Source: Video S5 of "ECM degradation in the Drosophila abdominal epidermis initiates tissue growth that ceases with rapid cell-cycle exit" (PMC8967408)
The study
The authors film the abdominal epidermis of living Drosophila pupae, where small nests of progenitor cells (histoblasts) lie among large larval epidermal cells (LECs), and measure cell division, tissue mechanics and the extracellular matrix (ECM) beneath the epidermis.

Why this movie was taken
To follow three basal ECM components, laminin B1, perlecan and collagen IV, each GFP-tagged in separate animals, with no experimental perturbation described. A title card opens a section on early pupa development; its panel layout is not known from the frames available. Early animals were imaged through the cuticle every 30 min. The later section has three columns (laminin B1, perlecan, collagen IV): top row, ECM alone in grey; bottom row, ECM in green with E-cad::mCherry (cell junctions) in magenta. Later frames are 10 min apart. The clock is hours:minutes after puparium formation (hAPF); animals were staged by head eversion, set as 12 hAPF. Scale bar 50 µm.

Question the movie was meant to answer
Does the amount or distribution of each ECM component change over time, and do the three components behave alike?

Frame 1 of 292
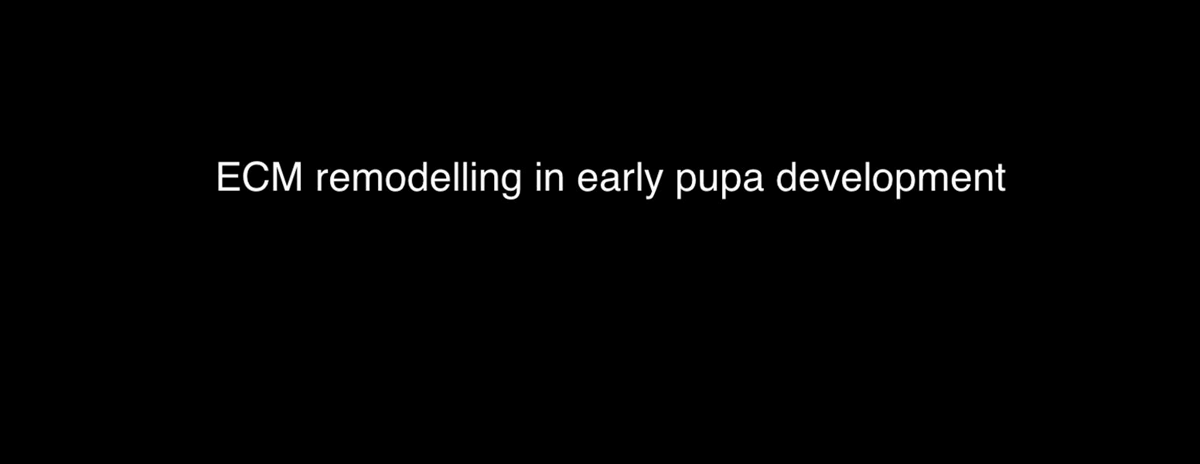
The abdominal epidermis of the fly pupa is a sheet of two cell populations on a shared basement membrane. Large, polyploid LECs cover most of the surface, and small diploid histoblasts sit among them in nests. Earlier work shows that histoblasts stay arrested through larval life, divide rapidly after pupariation under ecdysone control, then spread and replace the LECs, which are extruded and die.

Beneath both lies the ECM. In other fly tissues, laminin binds cell-surface receptors and seeds the sheet, collagen IV forms a cross-linked network that resists stretch, and perlecan is thought to make it more compliant. Much of the collagen IV comes from fat body and blood cells, so its supply and turnover need not match laminin's.

The experiment follows each GFP-tagged component in a separate animal, asking whether they change together. A falling signal could mean proteolysis, probably by matrix metalloproteinases, but also reduced deposition or thinning as the sheet stretches. Loss of all three would suggest dismantling of the whole membrane; loss of one, a change in composition.

The tissue's state cannot yet be read: this frame only announces early pupal ECM remodelling, the authors' term, and shows neither cells nor matrix.

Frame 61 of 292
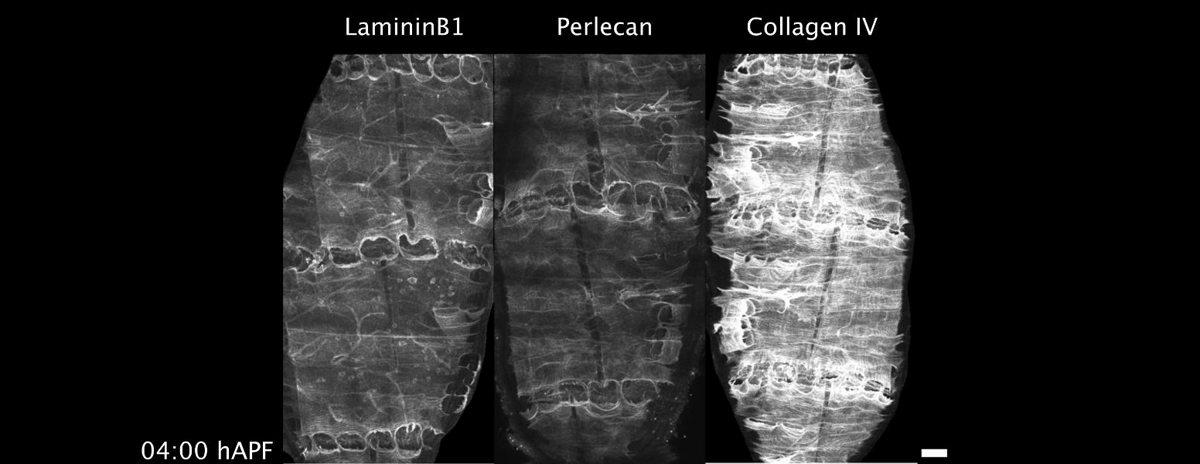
At 4 hAPF, about eight hours before head eversion, all three components form an extensive matrix under the dorsal abdomen. Laminin B1, perlecan and collagen IV share a segmental layout: a diffuse sheet crossed by transverse strands, with rows of bright-edged loops repeating along the body. The loops are probably matrix around larval muscle ends anchored at the segment borders, so some signal may belong to muscle rather than epidermis. Collagen IV also shows dense fibres and fine striations, perhaps folds in the sheet or the imprint of muscle sarcomeres.

No component is visibly missing, so wholesale dismantling has not occurred by this stage. Collagen IV's stronger signal does not establish greater abundance, because tags, animals and probably display settings differ. Earlier work places the histoblasts' first rapid divisions around this time, presumably on this larval matrix, but without a junction marker the nests cannot be identified confidently. This is a baseline; turnover cannot yet be judged.

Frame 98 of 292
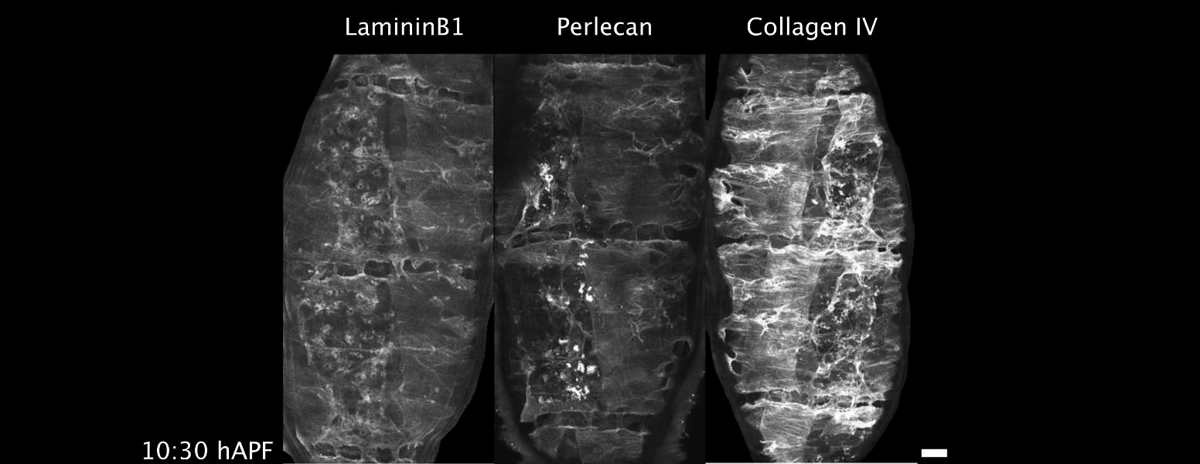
Between 7:30 and 10:30 hAPF, part of the larval matrix breaks up in all three animals, after all three dim by roughly a fifth to a quarter from 4:00 to 7:30. Within each segment, beside the dorsal midline and on one side of it, fibrous matrix gives way to bright-rimmed patches littered with clumps. Laminin B1 also marks many ring-shaped bodies, roughly 10-15 µm across, which become numerous from about 8:00 and then gather among fragments in the patches. Perlecan forms large bright aggregates, and collagen IV a ragged border around scattered specks.

The patches respect segment borders, and the striated matrix disappears there, so the lost layer is probably the sheath of larval dorsal muscles. The place and timing fit the external oblique muscles nearest the midline, which begin to die by 8 hAPF and are gone by 12, while the internal obliques persist [PMC6030163]. The rings are about the size of haemocytes, which may be collecting muscle and matrix debris, though no haemocyte marker is present.

Faint signal remains across the patch floors, as in the muscle-free midline strip, so the epidermal basement membrane may still be present. The earlier dimming, similar in all three, could be proteolysis or bleaching. Why one side goes first is unclear.

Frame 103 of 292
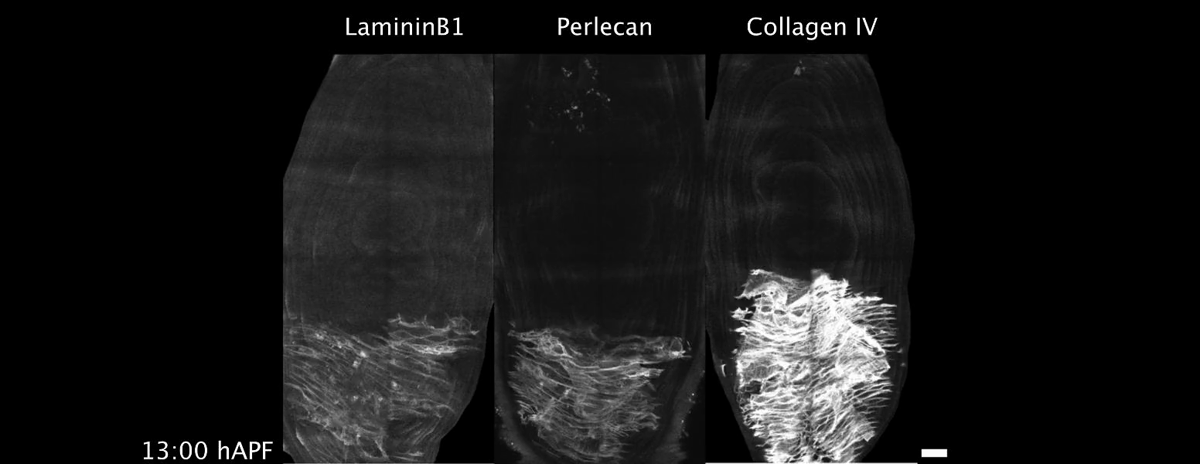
The pupa is going through head eversion, so the matrix shifts with the body rather than dissolving. In other work, ecdysis movements detach the body wall from the case, compress the animal lengthwise and push haemolymph forward to evert the head [PMC8331185]. Until 12:00 hAPF the segmental matrix still spans the abdomen, although it buckles, perlecan's large aggregates give way to finer specks, and the clump-filled patches persist in collagen IV. By 12:30 all three matrices have begun to withdraw toward the tapered, probably posterior end; the stepped, block-like edges probably come from movement during tiled imaging. By 13:00 each is packed into the posterior third to half of the view in transverse ridges. The region in front shows almost no matrix, but it is not necessarily empty case, since the everted head and thorax probably come to lie there.

The shared timing across three animals fits this staged whole-body movement. The ridges are probably a basement membrane folded by a shortened abdomen, so collagen IV's brighter signal need not mean new deposition. Its survival argues against wholesale ECM loss before eversion, but turnover cannot be measured through this displacement.

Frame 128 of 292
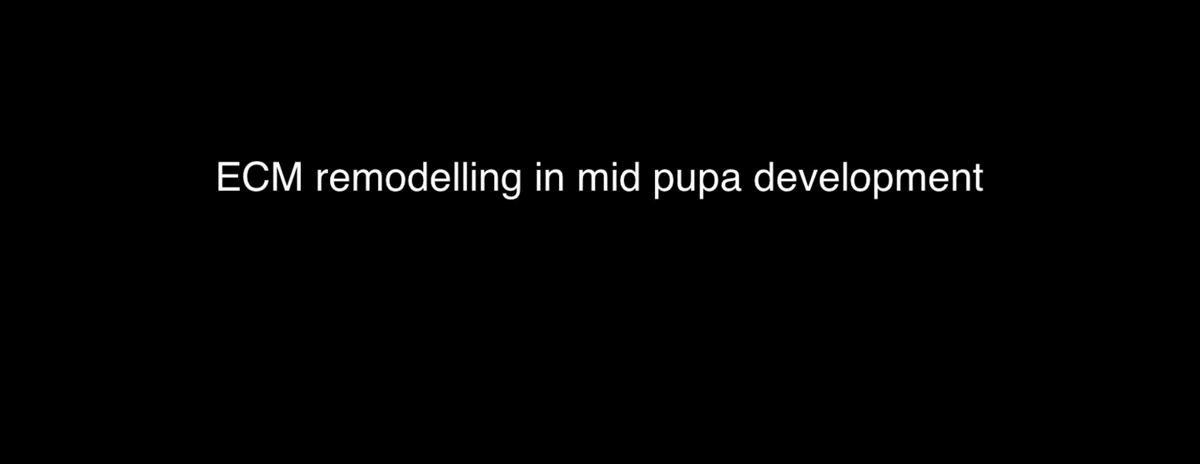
After head eversion, the pupa dismantles the larval matrix beneath its abdomen. The transverse ridges open into a holed mesh by 15:00 hAPF, break into strands and clumps by 17:00, and are largely scattered specks by 19:00. All three components follow this course. Laminin B1 still forms thinned, broken ridges at 15:00, but by 16:00-17:00 it is mostly clumps and rounded, partly ring-like bodies, with strands surviving at a segment border. Perlecan keeps transverse strands until about 18:00 and short pieces at 19:00, and collagen IV retains bright clumps and cables at 19:00. That order is tentative, because brightness and staging differ between animals.

Holes and fragments argue for proteolysis, probably by matrix metalloproteinases, rather than bleaching or unfolding alone. The rounded bodies may be debris or haemocytes carrying matrix, as the muscle-patch rings before eversion may also have been. A thin residual membrane could be too dim to see.

In earlier work histoblast nests begin to spread around this time, so matrix loss might free the epithelium, but no cells are marked here. The title card now opens the mid-pupal section, where renewed deposition can be tested.

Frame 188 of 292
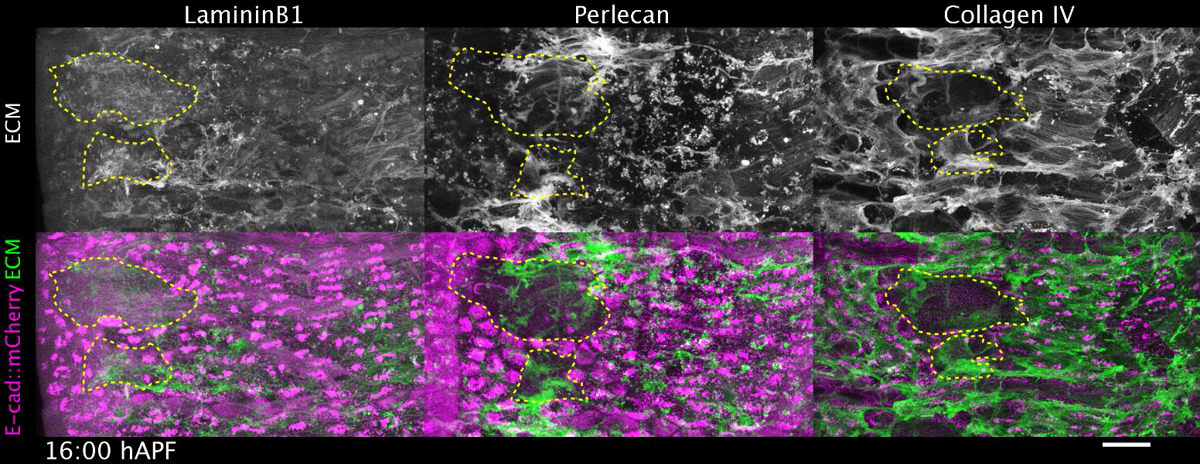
At 16:00 hAPF the larval matrix is partly broken down, and unevenly across the epidermis. The dashed outlines mark what by size and position are the larger anterior and smaller posterior dorsal histoblast nests: within them E-cad::mCherry is faint and fine-grained, without the coarse clumps scattered through the surrounding LECs. Those clumps are probably mCherry held in LEC endosomes or lysosomes rather than junctions.

The components now differ in pattern. Collagen IV remains a torn, elongated web under LECs and a dimmer but continuous sheet across the larger nest. Perlecan forms mostly specks under LECs, with dense star-shaped masses at the nest margins that send strands over part of the larger nest and across the smaller one. Laminin B1 is weak in general, yet forms a fine haze beneath the larger nest and haze with coarser strands around the smaller one. The dim collagen could mean early partial clearance beneath histoblasts or a membrane that was always thinner there, and the laminin may be residual or newly deposited.

The clock has stepped back from 19:00, so this is a closer view of the same breakup, not recovery.

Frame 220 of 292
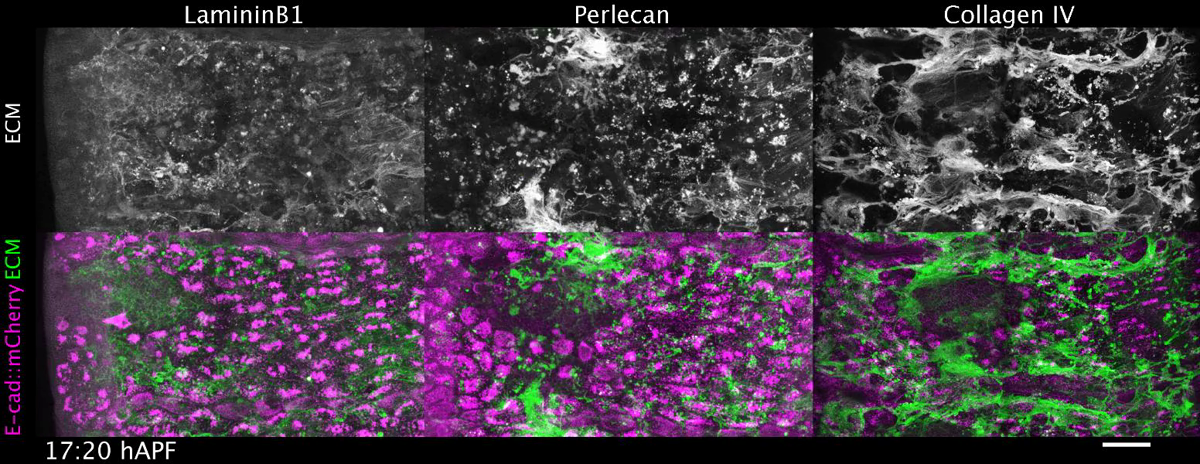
The larval matrix keeps breaking up, with each component at a different stage. Perlecan's strands still cross the larger nest at 16:40, then break between about 16:50 and 17:20, leaving the star-shaped masses at the nest margins. Where strands end, the matrix collapses into clumps that stay near the far attachment. That fits cutting and fragmentation in place; tension could also make the cut pieces recoil, but the frames do not require it. Laminin B1's strands around the smaller nest last until about 17:00, then fragment into clumps. Collagen IV's web beneath LECs is slower: it gathers into thicker cables around wider holes, and rounded specks become common by 17:20.

Beneath the larger nest two thin layers behave differently from the matrix around them. Laminin B1's fine haze survives while its strands fall apart nearby, and collagen IV's dim sheet loses little while the neighbouring LEC web drops to a similar level. Both suggest a separate thin membrane beneath the histoblasts, either protected or, for laminin, perhaps replenished.

The nests enlarge little and LECs still lie between them with their E-cad::mCherry clumps, so the strands break before any large-scale replacement, and spreading histoblasts did not simply sweep them aside.

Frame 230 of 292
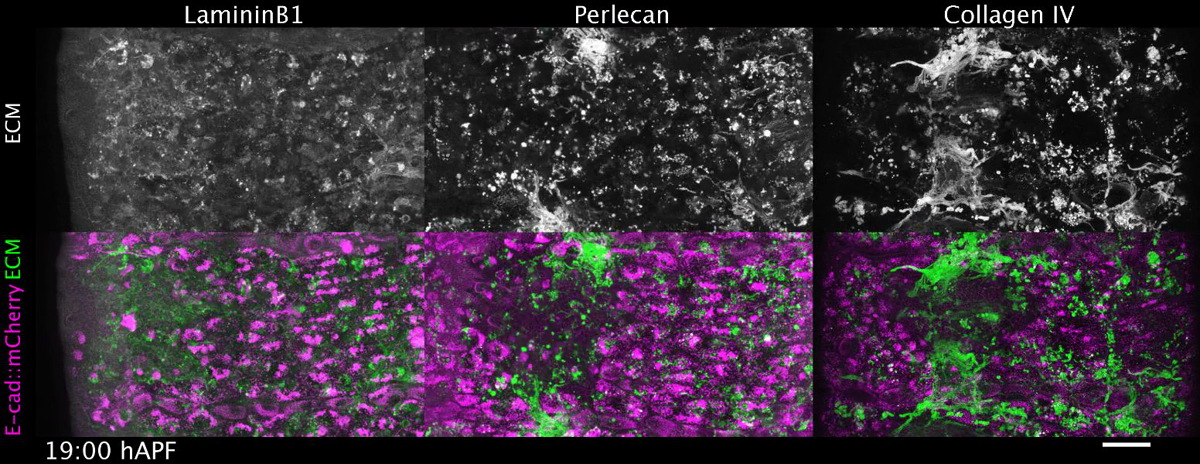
Breakdown now reaches the collagen IV web beneath the LECs. Its cables turn ragged by about 18:10 hAPF and are mostly beads and rounded clusters by 19:00. The pieces remain roughly along the former cables, which fits cutting and crumbling at many sites. Grape-like clusters could be fragments inside haemocytes, but no cell marker tests this.

The matrix at the nest margins lasts longest. Collagen IV keeps fibrous masses there, and perlecan keeps smaller remnants of its star-shaped masses. These sites may be better anchored, less exposed to proteases, or simply thicker to begin with.

The thin layers beneath the larger nest outlast the matrix under LECs. Collagen IV's dim, fibrous sheet there is now clearly brighter than the nearly bare LEC ground around it and only begins to fade near 19:00. Laminin B1's haze persists with only a slight dimming, which favours a protected or replenished layer.

Meanwhile the two nests begin to join. The LECs that separated them, still a row of rounded cells at 17:20 in the perlecan animal, are mostly gone by 19:00, and the area free of coarse E-cad::mCherry clumps has widened in all three animals. Histoblast expansion therefore overlaps the later breakup rather than waiting for it to finish.

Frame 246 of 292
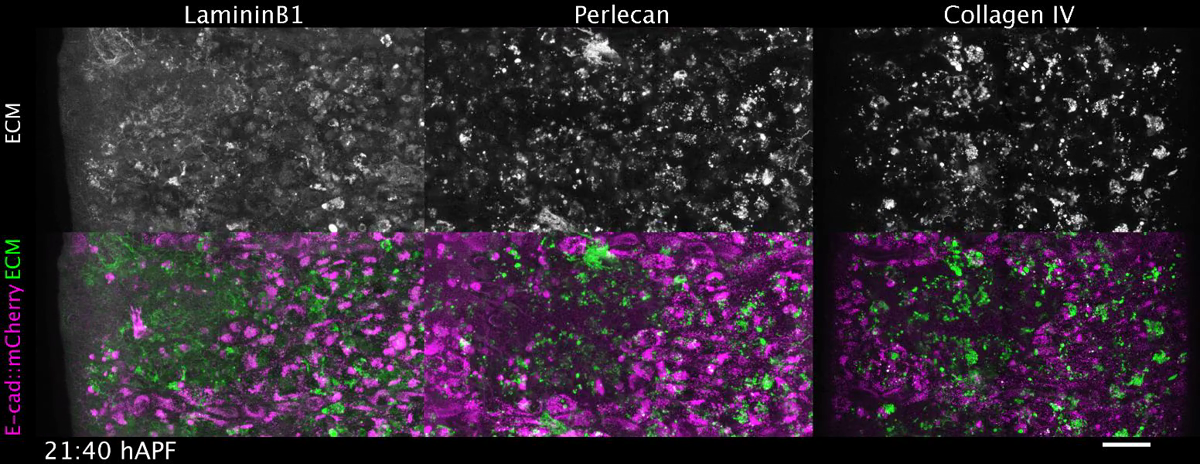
The pupa now clears the last anchored larval collagen IV. Its fibrous masses at the nest margins fray first: one is reduced to clumps by about 20:20 hAPF, while the other shrinks to a small tuft that is barely visible at 21:40. The dim collagen sheet beneath the larger nest also fades almost to the level of the surrounding ground. Remaining collagen IV sits largely in separate, grape-like clusters whose positions change between time points. Their roughly cell-sized, granular form strengthens the case for haemocytes holding fragments, although no marker confirms it. Some could instead carry newly made collagen, since moving collagen IV bodies beneath the pupal notum were taken as likely haemocytes or fat body cells [PMC10958205].

Perlecan's star-shaped remnants shrink but persist at the margins, so there perlecan outlasts collagen IV.

Laminin B1 behaves differently: its fine haze spreads outward with the joined nests, its leading edge advancing roughly 40-50 µm from 19:00 to 21:40, while the haze over the original nest dims a little further. Spread with slight fading could mean new deposition at the edge or stretching of an existing layer. The area free of coarse E-cad::mCherry clumps widens further in all three animals, so nest expansion continues as the last larval matrix is removed.

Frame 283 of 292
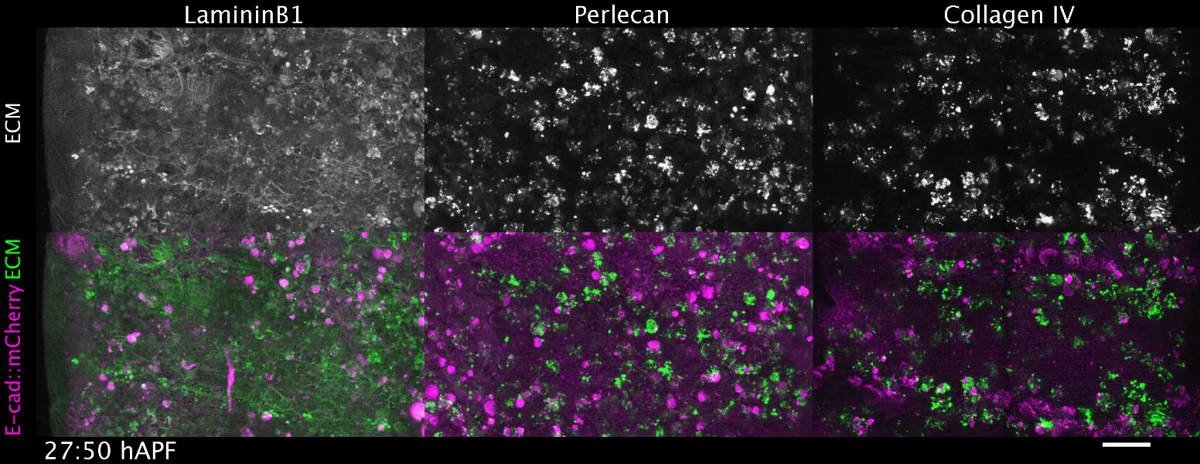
Histoblasts now replace the LECs over most of the imaged epidermis, and laminin B1 departs from the other two components. Territory marked by coarse E-cad::mCherry clumps shrinks from broad fields at 21:40 to narrow bands by about 25:00 hAPF, then mostly to scattered round bodies by 27:50. Those bodies are probably dying LECs or their remains inside haemocytes. The collagen IV animal still keeps bands of LEC-like signal.

Laminin B1's fine haze spreads with the advancing nest and covers nearly the whole field by 27:50, with a faint fibrous mesh. In the last ground to be occupied its background level rises by roughly a third, to match the original nest, which no longer dims. Spread without further thinning favours deposition under histoblasts, probably by the cells themselves, over stretching of a leftover layer.

Perlecan's last margin masses fray and disappear by about 24:50. Perlecan and collagen IV then remain in shifting, grape-like clusters, with no visible sheet. The histoblasts therefore spread on matrix apparently poor in both, which may be softer, although a thin layer could be hidden by the bright clusters.

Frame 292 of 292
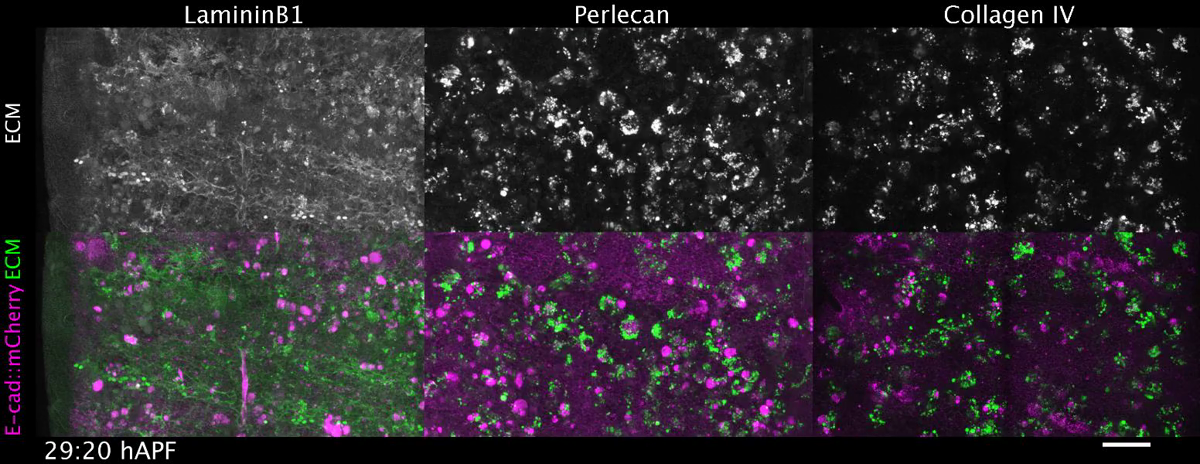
By 29:20 hAPF the three components have clearly diverged: laminin B1 forms a continuous layer beneath the new epidermis, while perlecan and collagen IV show no visible sheet and remain in clusters. Laminin's haze persists, and fine strands within it become sharper and more aligned in part of the field. They may be matrix assembling into fibres, or laminin around nerves, tracheae or developing muscle coming into focus.

Perlecan's clusters still shift between time points, and several now appear as rounded, roughly 15-20 µm rings of granules around dark centres. Some enclose E-cad::mCherry material, which strengthens the case for haemocytes carrying both matrix fragments and LEC remains, with the dark space probably a nucleus or vacuole. In the collagen IV animal the LEC-like bands shrink further, so its replacement is catching up.

The larval webs and strands of all three were dismantled, but only laminin visibly extends as a sheet by the movie's end. Later restoration of the others is not shown, and very thin layers could escape detection: under the pupal notum, a thin collagen IV membrane was recognised in side-view sections [PMC10958205].

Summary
The pupal abdominal epidermis replaces its large larval cells (LECs) with histoblasts while the basement membrane beneath both is dismantled. At 4:00 hAPF laminin B1, perlecan and collagen IV all form extensive segmental matrices. Between 7:30 and 10:30 a fibrous layer, probably around dying larval dorsal muscles, breaks up in patches. Around 12:00–13:00 head eversion displaces the remaining matrix and folds it into transverse ridges.

From 15:00 to about 21:40 that matrix opens into holes, tears into strands and crumbles into specks, probably through proteolysis. Remnants last longest at histoblast nest margins, where perlecan's disappear by about 24:50. Strands begin to break before the nests enlarge much, but from about 17:30 to 19:00 the two nests join while collagen IV is still crumbling, so breakup and expansion overlap. This movie does not test causation; in the study's companion film, nests overexpressing TIMP, a metalloproteinase inhibitor, barely spread from 16:00 to 31:45, which fits a need for matrix cutting.

From about 21:40 to 27:50 territory with LEC-like E-cad::mCherry clumps shrinks, later in the collagen IV animal. A fine laminin layer extends across the new territory, while perlecan and collagen IV remain in mobile clusters, probably haemocytes carrying fragments, through 29:20.

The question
All three components change in distribution: their larval webs are lost together, but they differ afterwards. Frames 61–128 show an extensive matrix, its displacement at eversion and its fragmentation. Frames 188–246 show unequal local timing: collagen IV's sheet lasts longer beneath the larger nest than beneath LECs, perlecan lasts longest at nest margins, and laminin's haze beneath the nest is never lost. Frames 246–292 show laminin B1 alone extending as a continuous layer.

The movie answers clearly for distribution and only partly for amount. Separate animals, different brightness, possible bleaching, tissue movement and bright clusters prevent quantitative comparison, and could hide thin perlecan or collagen IV layers. One animal per component is shown at each stage, so small timing differences are tentative.

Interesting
1. Laminin's haze lies beneath the larger nest at 16:00, fades only slowly there, and spreads with the histoblasts until it covers nearly the whole field without thinning further. They may deposit their own laminin-rich, collagen-poor membrane, which could be softer. I am fairly confident of the spread, less of its source. Photoconvertible laminin and histoblast-specific LanB1 knockdown would separate new from old; atomic force microscopy could test stiffness.

2. Collagen IV's dim sheet beneath the larger nest holds nearly steady until about 18:50 while the brighter LEC web around it falls to near background. Histoblasts may shield their membrane, or LECs may supply more protease. I am fairly confident of the pattern in this one animal, but not of its cause. Repeating it in more animals, with Mmp reporters and TIMP expressed separately in LECs or histoblasts, would test this.

3. Shifting, granular clusters, some ring-shaped and enclosing E-cad::mCherry material, suggest that haemocytes clear both matrix and LEC remains, though some could be bringing new matrix. I am moderately confident. A haemocyte marker with a lysosomal dye would confirm uptake, and haemocyte ablation would show whether they cut the matrix or only collect its fragments.

